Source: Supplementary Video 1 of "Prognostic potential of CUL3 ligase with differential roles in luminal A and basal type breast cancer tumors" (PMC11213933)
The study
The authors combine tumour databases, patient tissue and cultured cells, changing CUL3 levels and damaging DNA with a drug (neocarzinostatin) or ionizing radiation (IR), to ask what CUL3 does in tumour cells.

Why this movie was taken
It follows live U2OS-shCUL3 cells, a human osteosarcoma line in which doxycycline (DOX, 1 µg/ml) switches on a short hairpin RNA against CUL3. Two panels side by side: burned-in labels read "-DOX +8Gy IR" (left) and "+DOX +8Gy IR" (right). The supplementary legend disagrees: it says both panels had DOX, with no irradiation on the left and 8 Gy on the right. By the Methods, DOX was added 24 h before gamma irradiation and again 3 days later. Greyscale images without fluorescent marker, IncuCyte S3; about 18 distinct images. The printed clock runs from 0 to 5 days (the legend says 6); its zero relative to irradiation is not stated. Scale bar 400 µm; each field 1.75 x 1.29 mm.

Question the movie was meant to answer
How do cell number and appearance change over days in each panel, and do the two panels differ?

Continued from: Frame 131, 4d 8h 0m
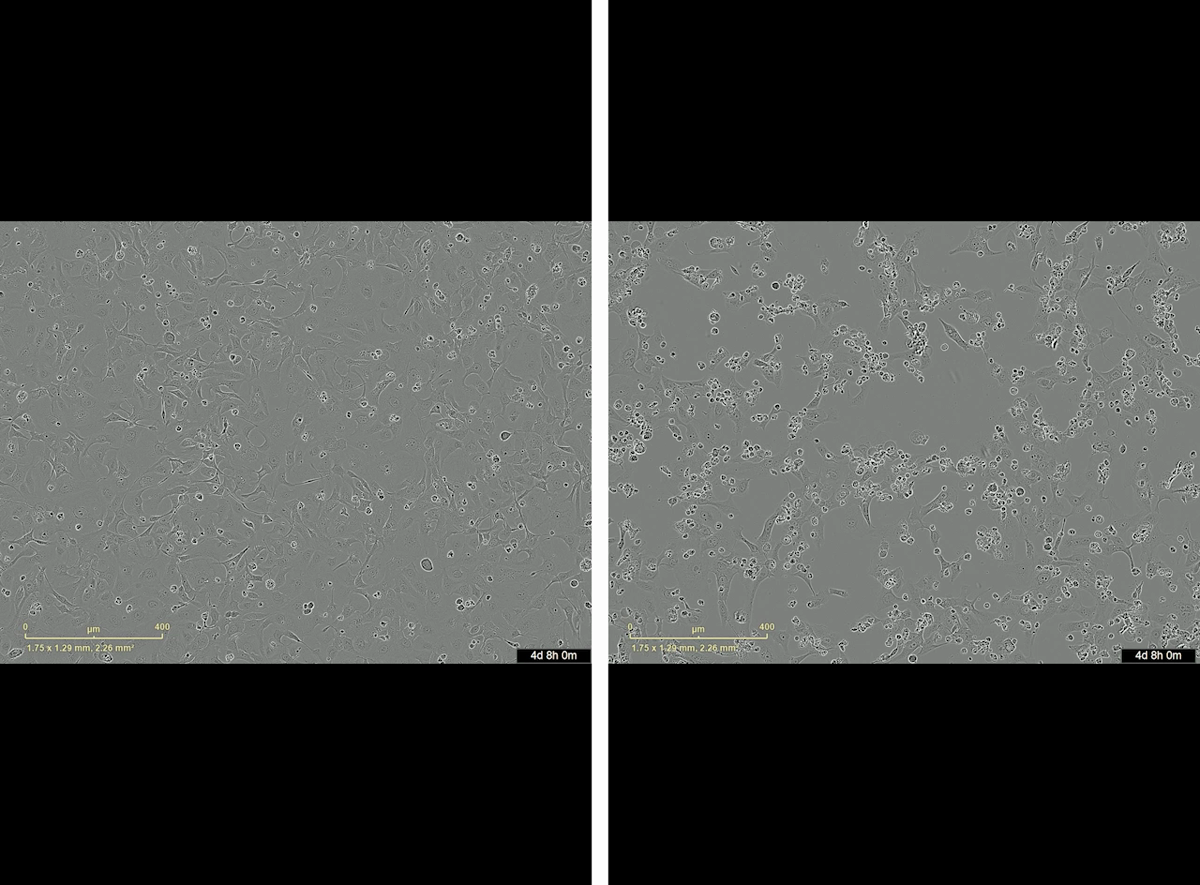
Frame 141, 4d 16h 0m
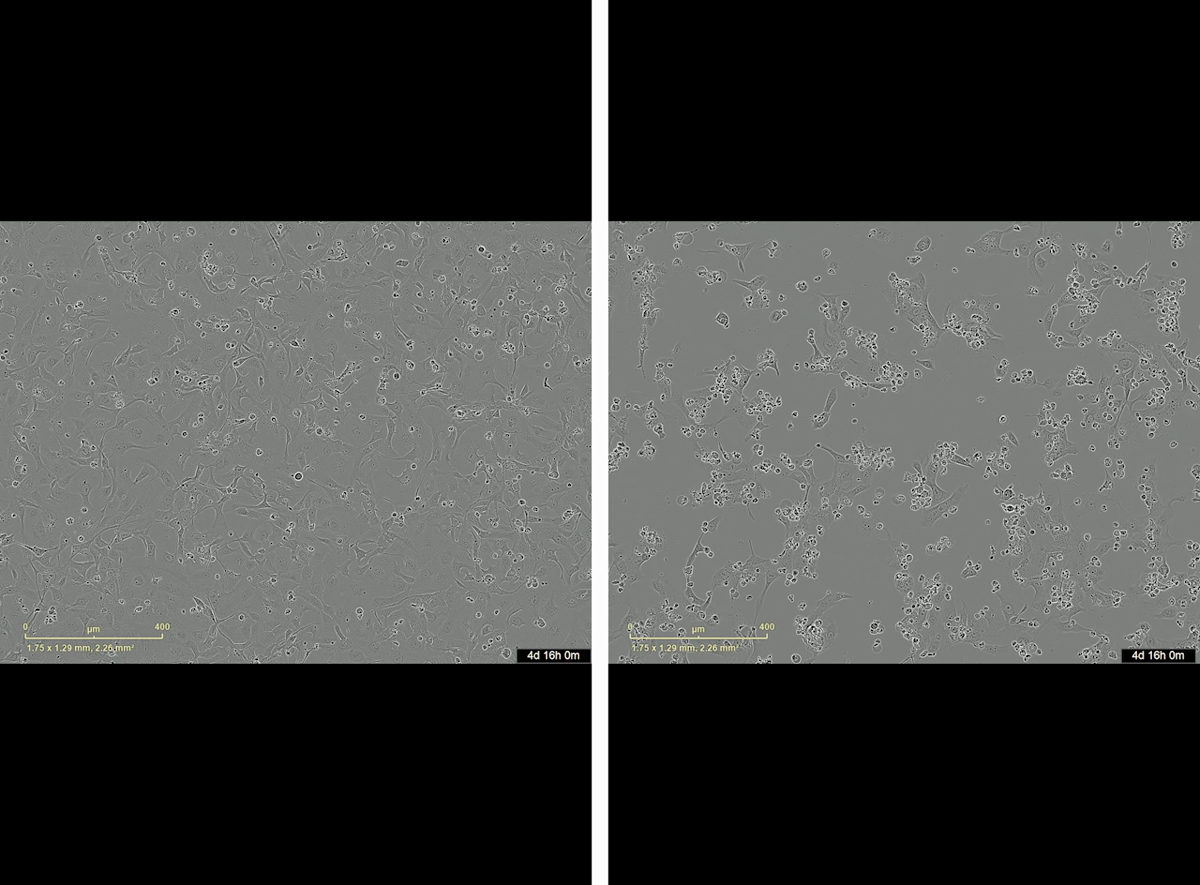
The population labelled +DOX keeps losing attached cells, and its layer is breaking into islands. Over these 8 h the gaps widen and merge, taking bare area from about a fifth to about a third of the field, and many strings of rounded cells along their margins break up or disappear. Fewer rounded bodies remain overall, but because flat cover also shrinks, this decline probably reflects dead cells washing off more than recovery. Most remaining beaded clumps sit on or beside spread cells, as if survivors were anchoring dying neighbours, though some now lie alone on bare substrate. Islands may also be contracting as cells pull together, so not all new bare area need mean death.

Some survivors stay broad and flat with visible nuclei, perhaps in lasting arrest; they are not refilling the space.

In the -DOX panel, flat cells still cover nearly all of the field, and small rounded and knobbly bodies stay about as numerous as 8 h before, though more patchily placed. Continuing delayed death balanced by detachment would look like this, if those labels hold, and the layer still tolerates it.

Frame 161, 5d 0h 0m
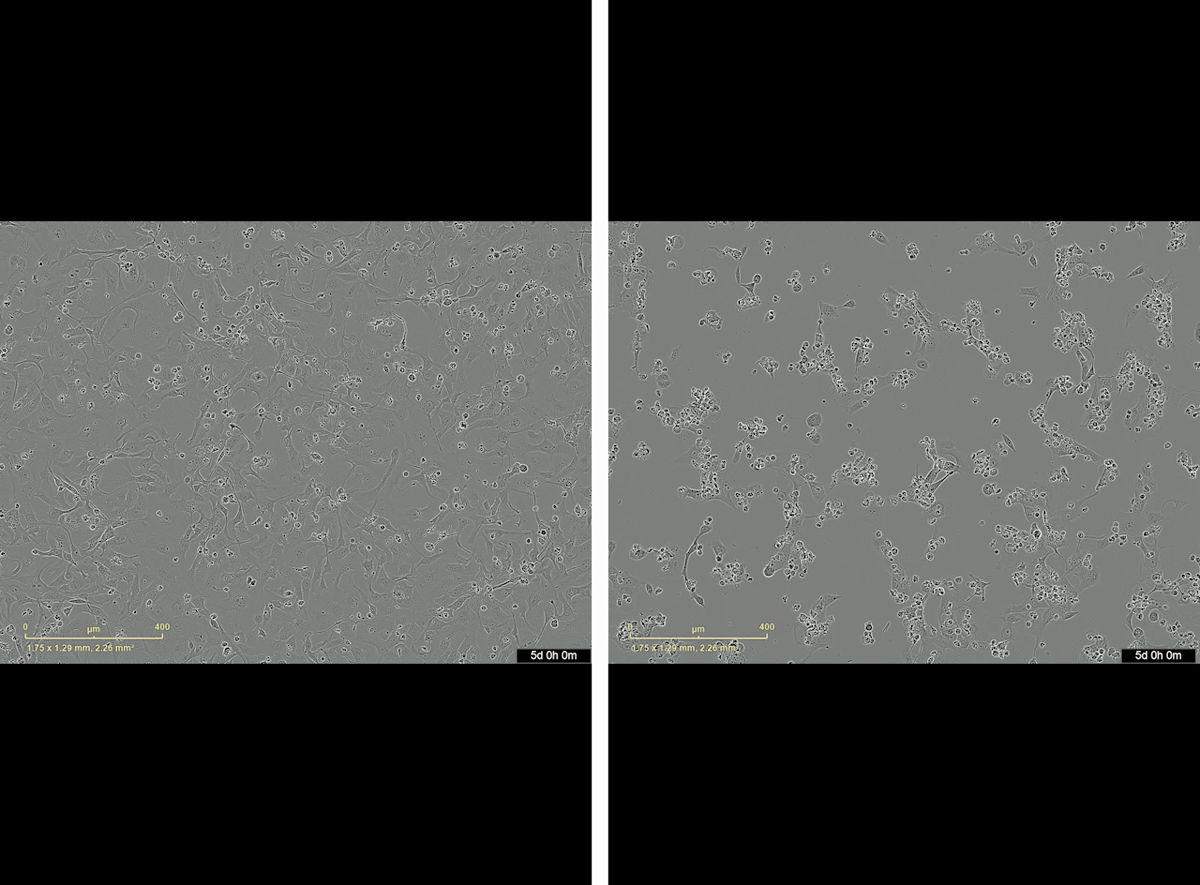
The surviving cells labelled +DOX draw into smaller, more separate islands, so loss still outpaces any repopulation. In this last 8 h step, bare substrate rises to over 40% of the field, about as much as at the start, and broad flat cells become scarcer. Remaining cells are crowded with beaded, probably apoptotic bodies, more of which now lie as isolated clumps on bare substrate. One group has pulled into a taut, narrow bundle, as expected when actomyosin tension acts on too few adhesions. Contraction as well as death therefore enlarges the gaps. A few spread cells with visible nuclei persist.

The -DOX layer still covers nearly all of its field, but rounded and beaded clusters increase and some cells become long and narrow, so it is deteriorating too, later and less severely.

Over five days that layer closed its bare substrate with broad, sometimes giant cells instead of packing densely, although unstressed U2OS cells usually double in a day or so. Other p53-competent lines enlarge in this way after irradiation (PMC5535951). This modestly favours the burned-in label of irradiation, though CUL3 loss might also slow division. If the labels hold, depleted cells fare worse after 8 Gy; proving radiosensitization needs an unirradiated +DOX control.

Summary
CUL3 scaffolds ubiquitin ligases whose adaptors select proteins for modification. Its loss could therefore alter checkpoint, mitotic and survival control in U2OS cells, especially after DNA damage. Both populations begin subconfluent, with about 40% of the substrate bare, but +DOX cells are already more often rounded at clock zero. -DOX cells spread steadily and nearly close their field by 72 h. They become broad, with wide-set and sometimes very large nuclei, so enlargement, probably in arrest, contributes to the cover. Knobbly, probably apoptotic bodies accumulate there from about 40 h, but the layer stays continuous to 120 h.

+DOX cells round up sharply between 24 and 32 h and again between 72 and 80 h, yet attached neighbours keep closing gaps until 80 h, when about 5% of the field is bare. Then the balance reverses: gaps reopen by 88 h, rounded material is highest at about 104 h, and the layer breaks into contracted islands, leaving over 40% bare at 120 h. This timing fits delayed death, perhaps after failed divisions, followed by detachment faster than replacement. Mitotic failure and apoptosis remain inferences, because no marker reports DNA damage, cell cycle stage, caspases or CUL3.

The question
The populations clearly differ in appearance and attached cover: +DOX has more rounded cells from the start, markedly from 32 h (1d 8h), and a failing layer at 104 and 120 h (4d 8h, 5d 0h), while -DOX deteriorates later and less. Cell number is only partly answered: rounded, dividing and dead cells cannot be separated, detached cells leave the field, and enlarged cells make cover a poor measure of number.

The movie answers the visible comparison clearly but its cause only partly. The panels differed at 0 h, there is one field each, and labels and legend conflict; -DOX cell enlargement modestly favours the burned-in labels. If they hold, DOX treatment worsens the outcome after 8 Gy; true radiosensitization needs unirradiated ±DOX panels and a DOX-only control in cells without the hairpin.

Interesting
First, +DOX single rounded cells rise in two steps (24–32 h, then 72–80 h), with a dip at 56 h as more material forms clumps. Cells may fail at successive divisions: in p53-compromised lines, irradiated cells died either in a first mitosis at 24–48 h or later, after aberrant divisions (PMC11735404). DOX re-addition may also contribute. Confidence is moderate for the two rises, low for the cause. Tracking H2B and FUCCI reporters every 10 min, with a caspase dye and mock re-additions, would separate these.

Second, +DOX survivors close gaps for three days and then, from about 88 h, cease to and pull into taut islands. In other work CUL3 ubiquitinates RhoA for degradation, and Cul3 loss in mouse brain raises active RhoA (PMC8443683), so CUL3 loss could raise contractility. The late onset means it must build slowly, or that contraction follows the loss of neighbours. Confidence is high for the reversal, moderate for contraction, low for RhoA; test RhoA activity, ROCK inhibition and knockdown-resistant CUL3.

Third, rounded +DOX bodies mostly stay on or beside spread cells and, from 8 h until the layer breaks up, rarely lie on bare substrate. Survivors may anchor dying neighbours, engulf them, or be harmed by them; selective wash-off could also explain it. I am fairly confident of the pattern only. Labelled-corpse uptake assays and mixed cultures of depleted and control cells would test this.

